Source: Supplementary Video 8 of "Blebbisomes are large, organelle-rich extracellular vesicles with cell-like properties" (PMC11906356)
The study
The authors examine a class of very large extracellular vesicles released by cultured human and mouse cells. They ask how these vesicles form, what they contain, how they behave after release, and how they compare with other extracellular vesicles and with cells.

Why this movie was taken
It accompanies the isolation method. Cultures were trypsinized, cells were removed by a 1,000 g spin and by 10 and 5 µm sieves, and the large vesicles were pelleted at 2,000 g, washed in PBS and kept at 37 °C for microscopy. The movie caption does not name the source cells; the matching still figure shows a preparation from MDA-MB-231 human breast cancer cells, so these are probably the same. No drug treatment is mentioned. Imaging is differential interference contrast (DIC), transmitted light without fluorescent markers; grey shading reflects optical gradients. Single panel, field 180 × 125 µm, length 19.5 h; about 39 distinct frames suggest roughly 30 min per step (inferred). No clock or labels are visible in the first and last frames.

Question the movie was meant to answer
What does the isolated fraction contain, and how do the objects in it look and behave over many hours without their parent cells?

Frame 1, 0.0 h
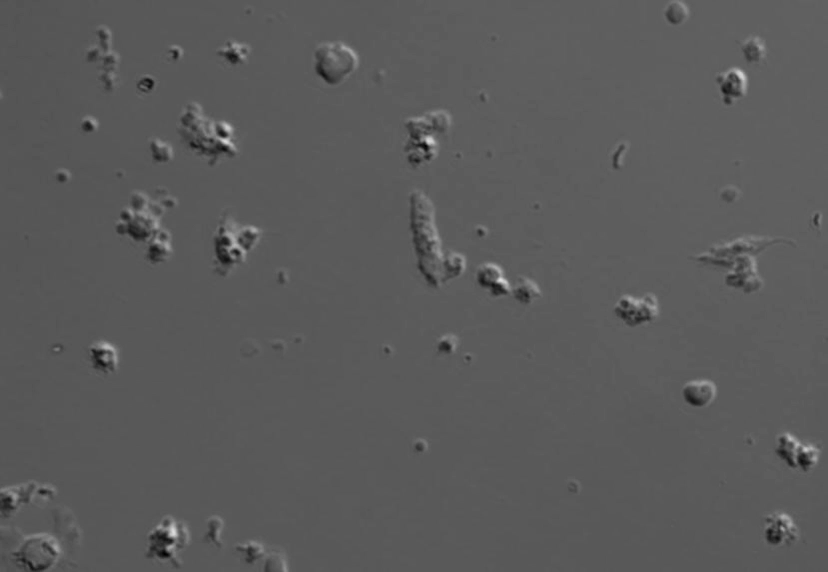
The system is a preparation of very large extracellular vesicles, probably from MDA-MB-231 breast cancer cells. Each would be a membrane-bound parcel of cytoplasm that has left its parent. Migrating tumour cells are known to shed such parcels from blebs, retraction fibres or pinched-off trailing pieces; a fragment that keeps cytoskeleton, mitochondria and ATP could hold its shape or even move for a time without a nucleus. The long recording tests how far that autonomy goes, and how much of the fraction is vesicle rather than debris or escaped cell.

At the start the fraction is strikingly mixed. Smooth spheres, the largest about 10 µm across, look like sealed, osmotically rounded vesicles, while lumpy clusters of 5–12 µm could be blebbing fragments or aggregates stuck together during pelleting. Particles of 1–3 µm lie between them. Two objects are not round: a granular rod about 20 µm long and 5 µm wide with a small body at its base, and a spread, tapering piece with a thin process. Such shapes usually need adhesion or internal cytoskeleton, so these are the best candidates for active behaviour, though one still frame cannot show it. Both are narrow enough to have slipped through a 5 µm sieve. DIC alone cannot exclude a nucleus or prove that any membrane is intact.

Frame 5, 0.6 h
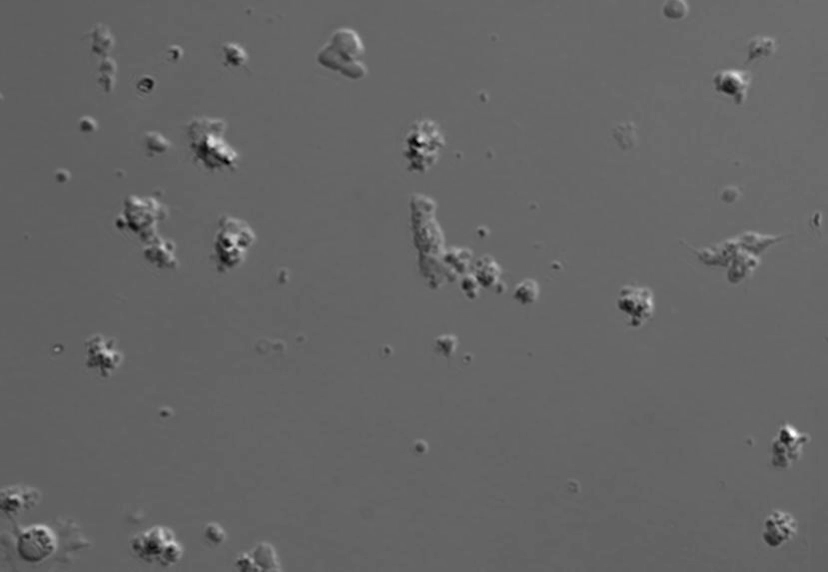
Many of the larger vesicles are actively remodelling without their parent cells. Most lumpy bodies stay roughly in place but their surface knobs are rearranged, while neighbouring 1–3 µm particles mostly keep their shape and position, so drift or general shaking is a poor explanation. The likely process is blebbing: cortical actomyosin squeezes the cytoplasm and membrane bulges where it detaches from the cortex. In cells a bleb expands within about 30 s and retracts over 1–2 min (PMC4632591), so each half-hour step samples many unseen cycles. This weakens my earlier idea that the clusters are just pelleted aggregates. The largest smooth sphere now has rounded lobes, so it is not a passive osmotic ball either, though swelling or apoptotic-type blebbing could look similar.

The tapering piece has broadened and extends a process on its other side, which suggests protrusion with adhesion. The rod keeps its length but looks more segmented. A smooth sphere about 7 µm across has gone from beside the lower-right vesicles, probably because it was not attached. A small curved body has given way to a faint granular patch nearby; it may have flattened, lost its contents, or simply be a thin flake that tipped from edge-on to face-on.

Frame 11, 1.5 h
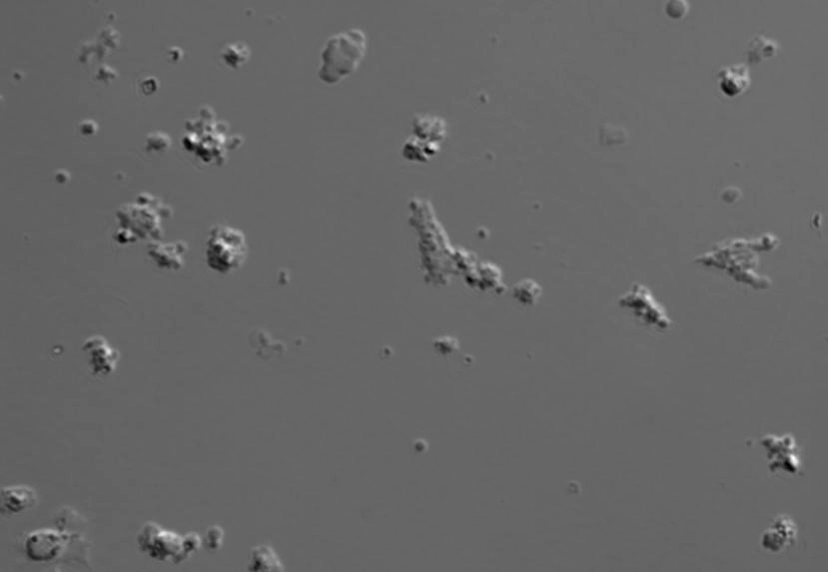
The large vesicles keep reshaping, and some of the changes reverse, which favours contractile activity over simple breakdown. One lumpy body pinched into two unequal lobes and then rounded up again. Another, near the lower right, stretched almost into two pieces before gathering back into one knobbly mass. Cortical actomyosin squeezing cytoplasm between lobes would explain this, with retained ATP as the probable fuel. The large smooth vesicle likewise passes from three lobes to a two-lobed sausage to a scalloped oval, without obvious change in size.

The tapering piece has withdrawn its thin processes and now has three arms, two of them blunt and knobbed, so its protrusions are reversible; it remains in place, probably still adherent. The rod holds its length but narrows at its free end. The round body at the lower left has flattened within its thin skirt, resembling spreading, and could be a small escaped cell.

Most small particles stay put, though a few disappear, probably drifting off. The upper-left chain has become looser and fainter, possibly through disintegration.

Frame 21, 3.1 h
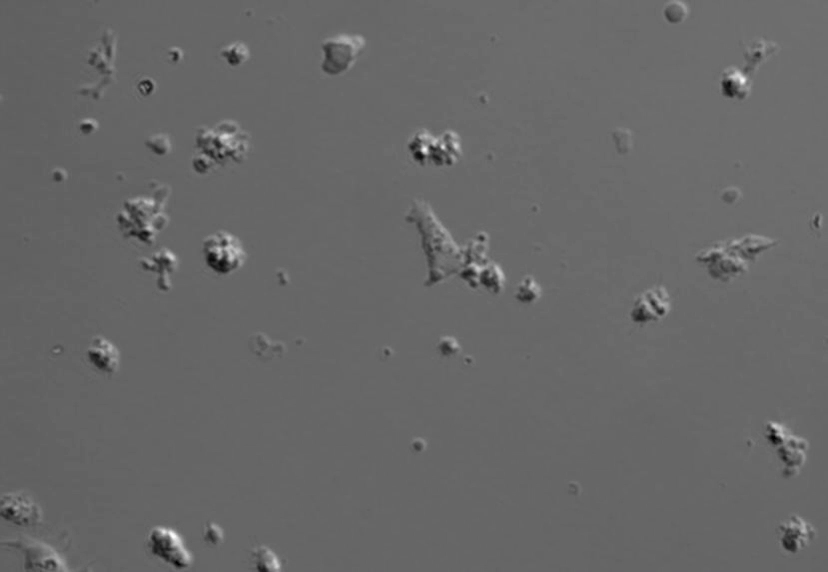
Some vesicles are now spreading as well as blebbing. The rod bulges at its base, smooths out, then by 3.1 h becomes a flattened triangle with two sharp basal corners. Corners like these suggest adhesion sites pulled taut by actomyosin, so it probably keeps working adhesion and actin machinery; DIC cannot show either, nor exclude a nucleus. The faint upper-left chain draws out into a coherent, process-bearing strand, so my suggestion that it was disintegrating looks wrong. The faint body at the upper right also sends out thin processes, and the tapering piece exchanges its arms for a lumpy body with one flat, pointed extension.

Most other lumpy vesicles keep blebbing nearly in place: the upper-central one gathers into one mass, then divides into two lobes again along a new axis. The large smooth vesicle passes through three lobes to a compact cup. The lower-left skirted body loses its round centre, spreads and shifts toward the field edge, keeping an escaped cell possible.

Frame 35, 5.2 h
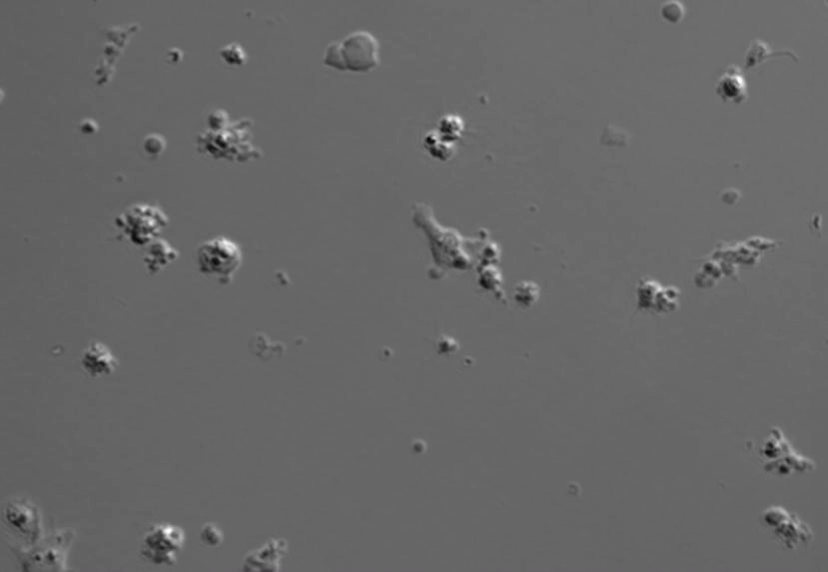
More than five hours after isolation the larger vesicles are still reshaping, so whatever fuel and cytoskeleton they carried has not obviously run down. The former rod gives up its taut triangle: its sharp basal corner draws in, leaving a small rounded knob, and cytoplasm gathers into a swollen base below a narrow neck. This suggests that an adhesion released while others, perhaps including contact with the neighbouring knobbly bodies, held.

The tapering piece, a knobbly mass with one pointed extension until 4.9 h, is drawn out into a beaded strand by 5.2 h. Renewed blebbing or membrane pearling could explain this, and early fragmentation is possible. The faint upper-right body extends a curved process roughly 7 µm long within the last step.

The upper-central body gathers, stretches and pinches into two lobes again, now with a few short, fine processes at its side. The large smooth vesicle passes through a sausage to two unequal lobes. The left-hand pair comes back into contact without visibly merging, while most small particles remain inert.

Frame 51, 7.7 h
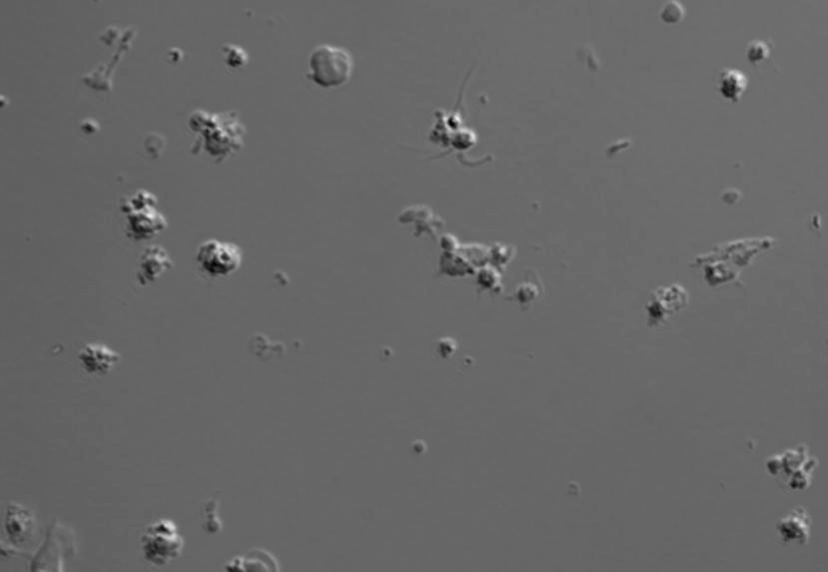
The vesicles remain able to build and withdraw protrusions. The upper-central body, which showed only short spikes at 5.2 h, puts out fine processes that radiate about 12–15 µm by 6.9 h. It stays in place as they lengthen, favouring filopodium-like actin extension over retraction fibres, though thin membrane tubes are possible. By 7.7 h fewer remain, and one bends to end on a tiny stationary particle, as if its tip had caught there and its shaft had gone slack.

The former rod's neck thins and its free end rounds into a knob, then spreads as a ragged patch joined by at most a fine bridge; opposing contraction and adhesion may be dividing it. The upper-left strand likewise stretches between two flattened ends. The tapering piece regains a pointed strand while its lower beads gather into an angular body beneath it.

The large smooth vesicle rounds up from two lobes, the upper-right body withdraws its curved process by 5.7 h, and the touching left-hand pair separates unmerged. One small sphere beside the uppermost left-hand vesicle, knobbly at the start and smoothly rounded before this interval, fades by 5.7 h to a ghost that then stays unchanged, probably through membrane rupture. Survival is therefore uneven.

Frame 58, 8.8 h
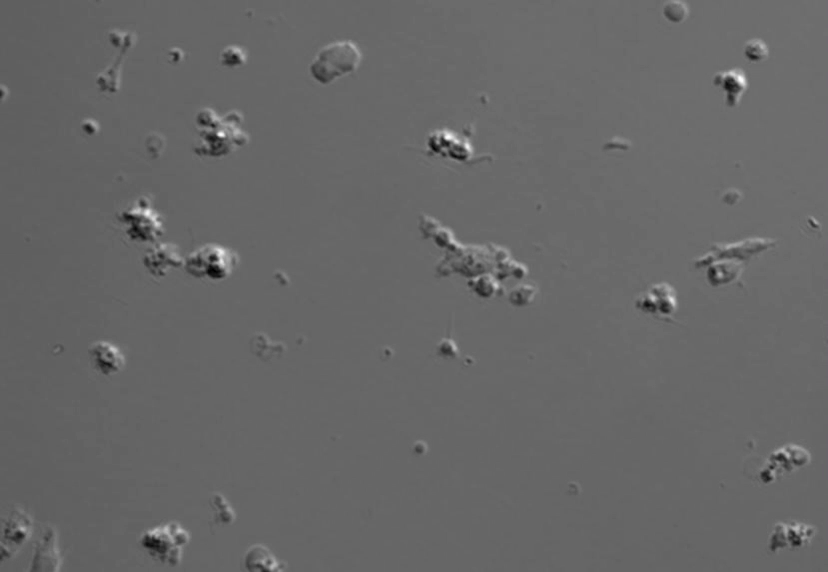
The vesicles can apparently re-gather as well as stretch, so a long extension need not end in fragmentation. The former rod's ragged end patch shrinks back by 8.3 h and by 8.8 h lies in a beaded arm continuous with the main body, while that body flattens into a broader, rough-edged sheet. My suggestion that it was dividing now looks doubtful; release of the distal adhesion, with cortical tension reeling the patch in, fits better, though DIC cannot prove the cytoplasm stayed connected.

The upper-central body loses its longest process by 8.3 h and compacts into a knobbly oval, keeping a few thin side processes. A vesicle only about 4 µm across, below the former rod, puts out fine processes, one reaching roughly 6 µm, so even small fragments may carry enough actin machinery to do this.

The upper-left strand's ends round up into a dumbbell, and the large smooth vesicle becomes two-lobed again. The left-hand pair touches again, and its lower member then meets a third vesicle, without visible fusion.

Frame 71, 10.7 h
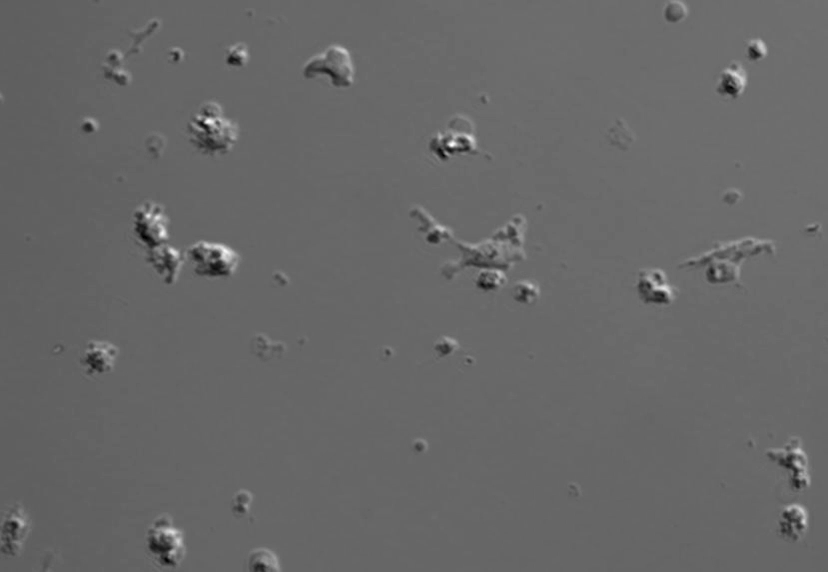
Nearly eleven hours after isolation, adhesion and contraction still appear to shape these vesicles, and one small vesicle has begun to travel. The former rod pulls in three directions: its main sheet draws out corners, including a narrow foot, and by 10.7 h the beaded arm hangs on by a fine bridge. Tension between adhesions would explain this, so division is open again, as re-gathering was evidently not final. The upper-left strand also thins between its ends, which by 10.7 h are joined by at most a fine tail.

A vesicle about 4 µm across, above the lowest left-hand one, stretches into a chain, briefly separates into two pieces and gathers again by 10.3 h, having shifted about 4 µm since 8.8 h while inert neighbours stay put. Stretching and re-gathering could carry it forward, though fluid flow on a loosely held body is possible.

The upper-central body keeps one shortened, straight process still ending on the tiny particle it reached at 7.2 h, and from 9.8 h carries a smooth, clear bleb about 5–6 µm across by 10.7 h. Ordinary blebs retract within minutes, so half-hour samples cannot say whether this is one bleb or several at the same weak spot.

The pale rod-shaped fragment turns back into a granular patch like the one that stood there before 5.7 h, as a thin flake tipping face-on would. The sphere beside the former rod has lost its knobs and barely changes from 9.2 h. The large smooth vesicle bends into an arch, and the third left-hand vesicle separates unmerged.

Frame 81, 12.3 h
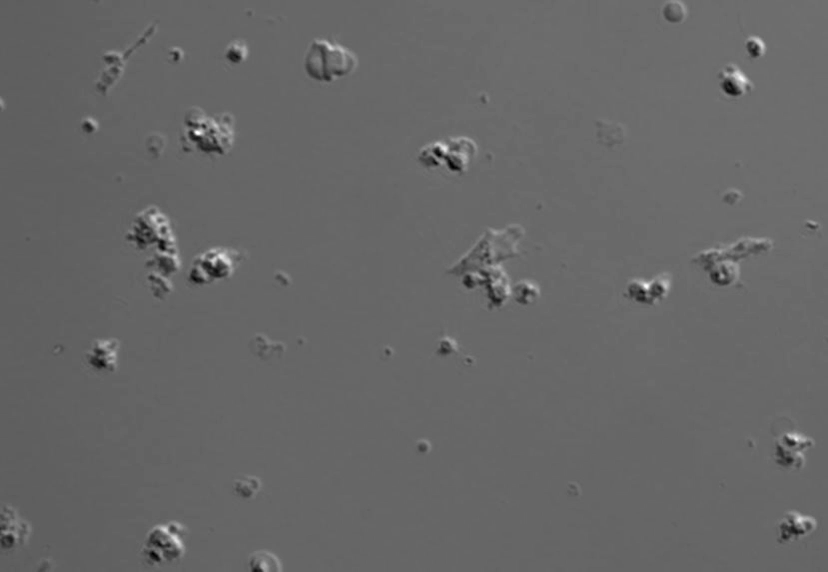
The vesicles can still undo what looked like separation, so tension and adhesion keep trading places in this fraction past twelve hours. The former rod's beaded arm is gone by 11.5 h, with no remnant left where it lay and beads now crowding that side of the sheet. It was therefore probably reeled in again. By 12.3 h the sheet is pulled into a taut triangle with a new sharp corner, as if it had re-adhered and contracted. The upper-left strand is one continuous strand about 20 µm long again, its lower end thickened.

The upper-central body still carries a clear bleb, a lower cap by 12.3 h, while pinching into two lobes beneath it, suggesting a local cortical defect rather than whole-vesicle failure. The large smooth vesicle folds up from its arch into a compact, clefted body and at 11.8 h bears a fine, straight process roughly 8–10 µm long, shortened or gone by 12.3 h; so this smooth vesicle can protrude too. The two-lobed vesicle beside the tapering piece likewise extends a curved process roughly 8 µm long by 11.8 h and loses it by 12.3 h. The angular body under the tapering piece, nearly unchanged from 8.3 to 10.3 h, rounds into a sphere, as expected if cortical tension had outlasted some of its attachments. The left-hand vesicles are linked by a lumpy chain at 11.8 h and the third is free again by 12.3 h.

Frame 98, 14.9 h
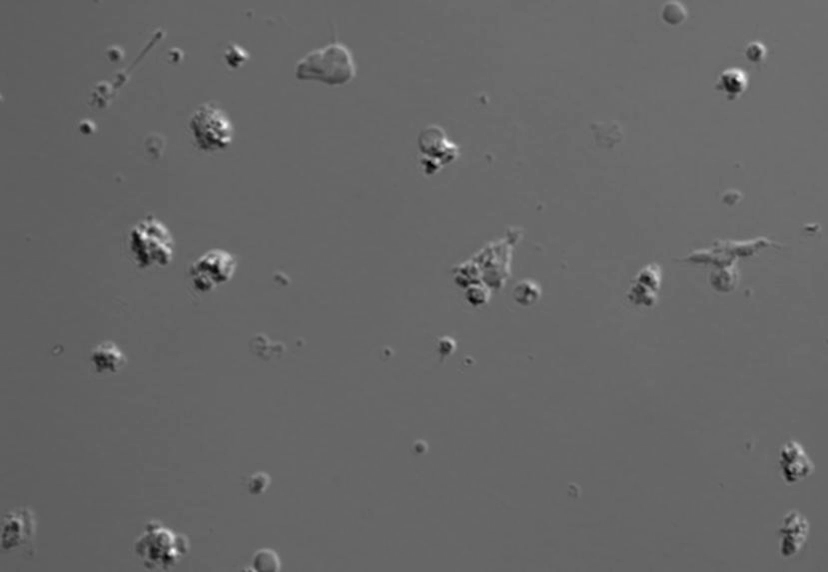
Nearly fifteen hours in, several vesicles pull their outlying parts back into compact bodies, as continued cortical contraction would do. The upper left-hand vesicle, drawn into a beaded tail at 12.3 h, touches the third vesicle at 13.2 h, lets go by 13.5 h and has become one knobbly, round body by 14.0 h, which then tightens. The tail took up the place of the lower member of the "pair", so those two were perhaps one vesicle repeatedly stretching, and my "unmerged" reading is doubtful for them.

The former rod keeps redrawing its corners and narrows to a ragged, beaded sheet, while the tapering piece lengthens to about 22 µm with sharp ends, as if pulled between adhesions. The sphere hanging under it loses contrast from 14.0 h and gains a faint halo, probably by swelling or leaking. The large smooth vesicle puts out short-lived fine processes and by 14.9 h has a flat snout, so it too may adhere.

The upper-central body's clear bleb has shrunk to a small cap by 13.2 h and is about 6–7 µm across again by 13.5 h. The cortex can therefore repair itself, and new blebs probably form at the same weak spot. From 14.0 h a 3–4 µm sphere lies free beside the upper-left strand, which until then carried a similar knob on its side; shedding is more likely than drifting in. The small travelling vesicle near the lowest left-hand one is now about 15 µm from its starting place.

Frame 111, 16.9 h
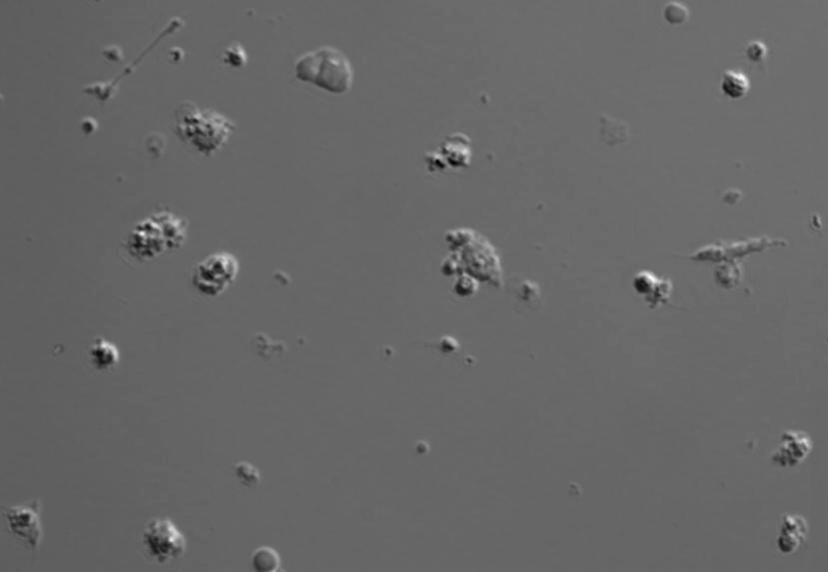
The vesicles still contract, protrude and re-adhere at almost seventeen hours, while two others come to rest. The former rod keeps a sharp corner until 16.0 h, loses it by 16.6 h as its sheet rounds up, and by 16.9 h points a new corner the opposite way, as expected if one adhesion let go and tension shifted to another. The upper-left strand instead stretches to about 25 µm, its middle thinning to a taut thread above a flattened foot, probably because its ends pull or move apart. A short stalk or bead lies between the strand and the small free sphere beside it from 15.5 h, again hinting that the sphere came from the strand.

The upper-central body's large clear bleb has shrunk again by 15.5 h and returns as a shallow cap, fitting repeated blebbing at one spot. The uppermost and lower-right left-hand vesicles briefly extend fine processes about 5 µm long, gone by 16.9 h, and the uppermost one now carries a clear bleb. The large smooth vesicle withdraws its snout and process, so any adhesion was temporary.

The sphere beside the former rod collapses by 16.0 h to a faint core with thin, empty-looking rings. It had hardly changed shape since about 9 h, so its blebbing probably stopped hours before its membrane failed. The vesicle at the lower field edge, long alternating between clear domes and knobs, shows only a smooth sphere from 16.0 h, as if its visible part had also stopped blebbing.

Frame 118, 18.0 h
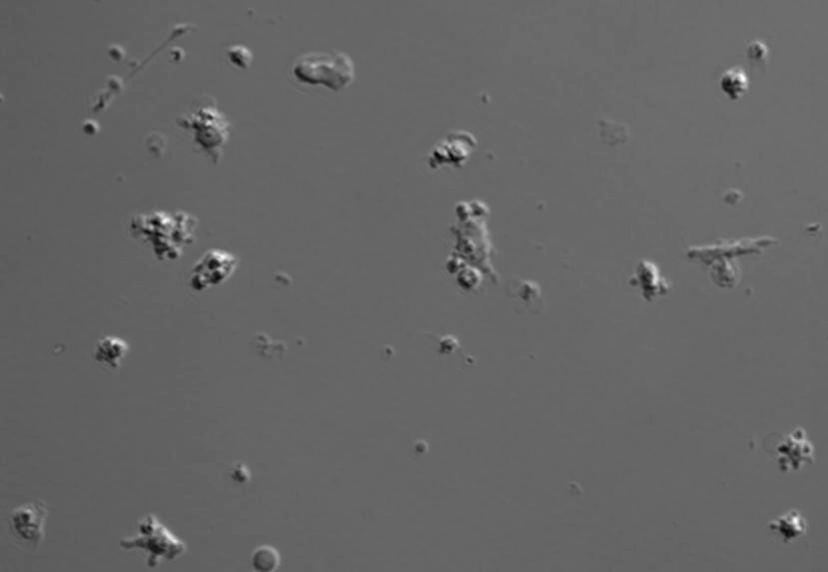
Eighteen hours after isolation the vesicles still remodel strongly, and several now break their round outlines with blunt arms rather than surface blebs alone. The lowest left-hand lumpy vesicle, compact at 16.9 h, loosens by 17.5 h and has thick, knobby arms about 5 µm long by 18.0 h. The large vesicle above it opens into a V, then gathers into a wedge. Uneven cortical contraction, driving cytoplasm into weaker regions, would explain both; adhesion may hold the arms out, but is not shown.

The former rod's sheet lengthens and narrows, trailing a thin lower corner while two rounded knobs gather at its opposite end, consistent with tension along a new axis. The upper-left strand stays continuous and stretched. The upper-central body reunites its two lobes beneath a curved clear cap, and the large smooth vesicle bends from a two-lobed oval into a bean.

The smooth sphere near the upper-right edge disappears between 17.5 and 18.0 h without a visible ghost, through drift or rupture.

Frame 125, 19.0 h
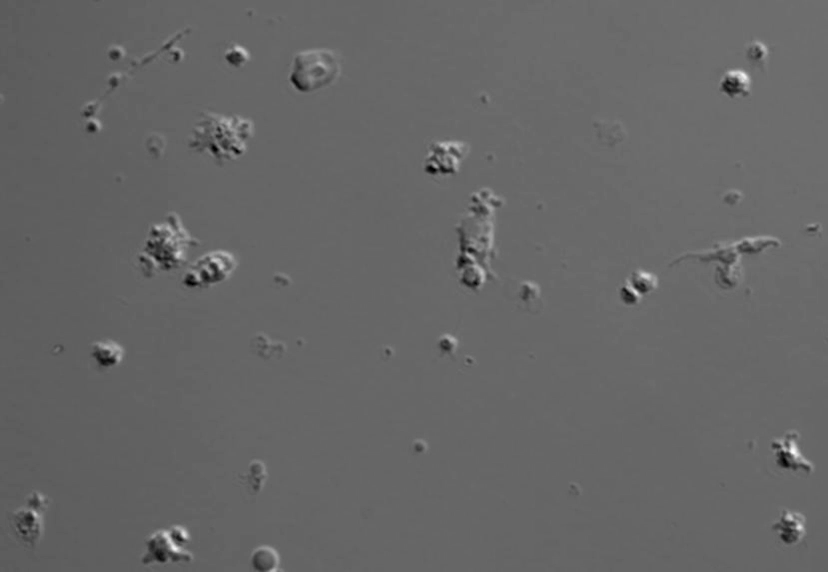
At nineteen hours the vesicles still move cytoplasm between their parts, and some withdraw protrusions while others extend them. The lowest left-hand vesicle gathers its arms into a lobed mass by 18.4 h, then puts out new blunt feet, so the arms were reversible. The two-lobed vesicle beside the tapering piece first compacts, then by 19.0 h becomes two smooth spheres in contact. A contractile constriction could do this, but they have re-gathered before, so division is unproven. The tapering piece meanwhile draws out a thin curved process, reaching about 24 µm overall, while the pale sphere beneath it takes no part.

The upper-left strand's flattened foot thins to a thread by 18.4 h while thickenings appear farther up, as if released cytoplasm flowed along it. The upper-central body's clear cap gives way by 18.4 h to several broad, pale lobes, which are gathered into a compact knobbly mass by 19.0 h, again showing that its blebs can be taken back. The roughly 4 µm vesicle that travelled earlier has stayed near its new place since about 15 h, and now elongates into a bulb with a faint, granular tail. It has stretched and re-gathered like this before, so active stretching is more likely than leakage.

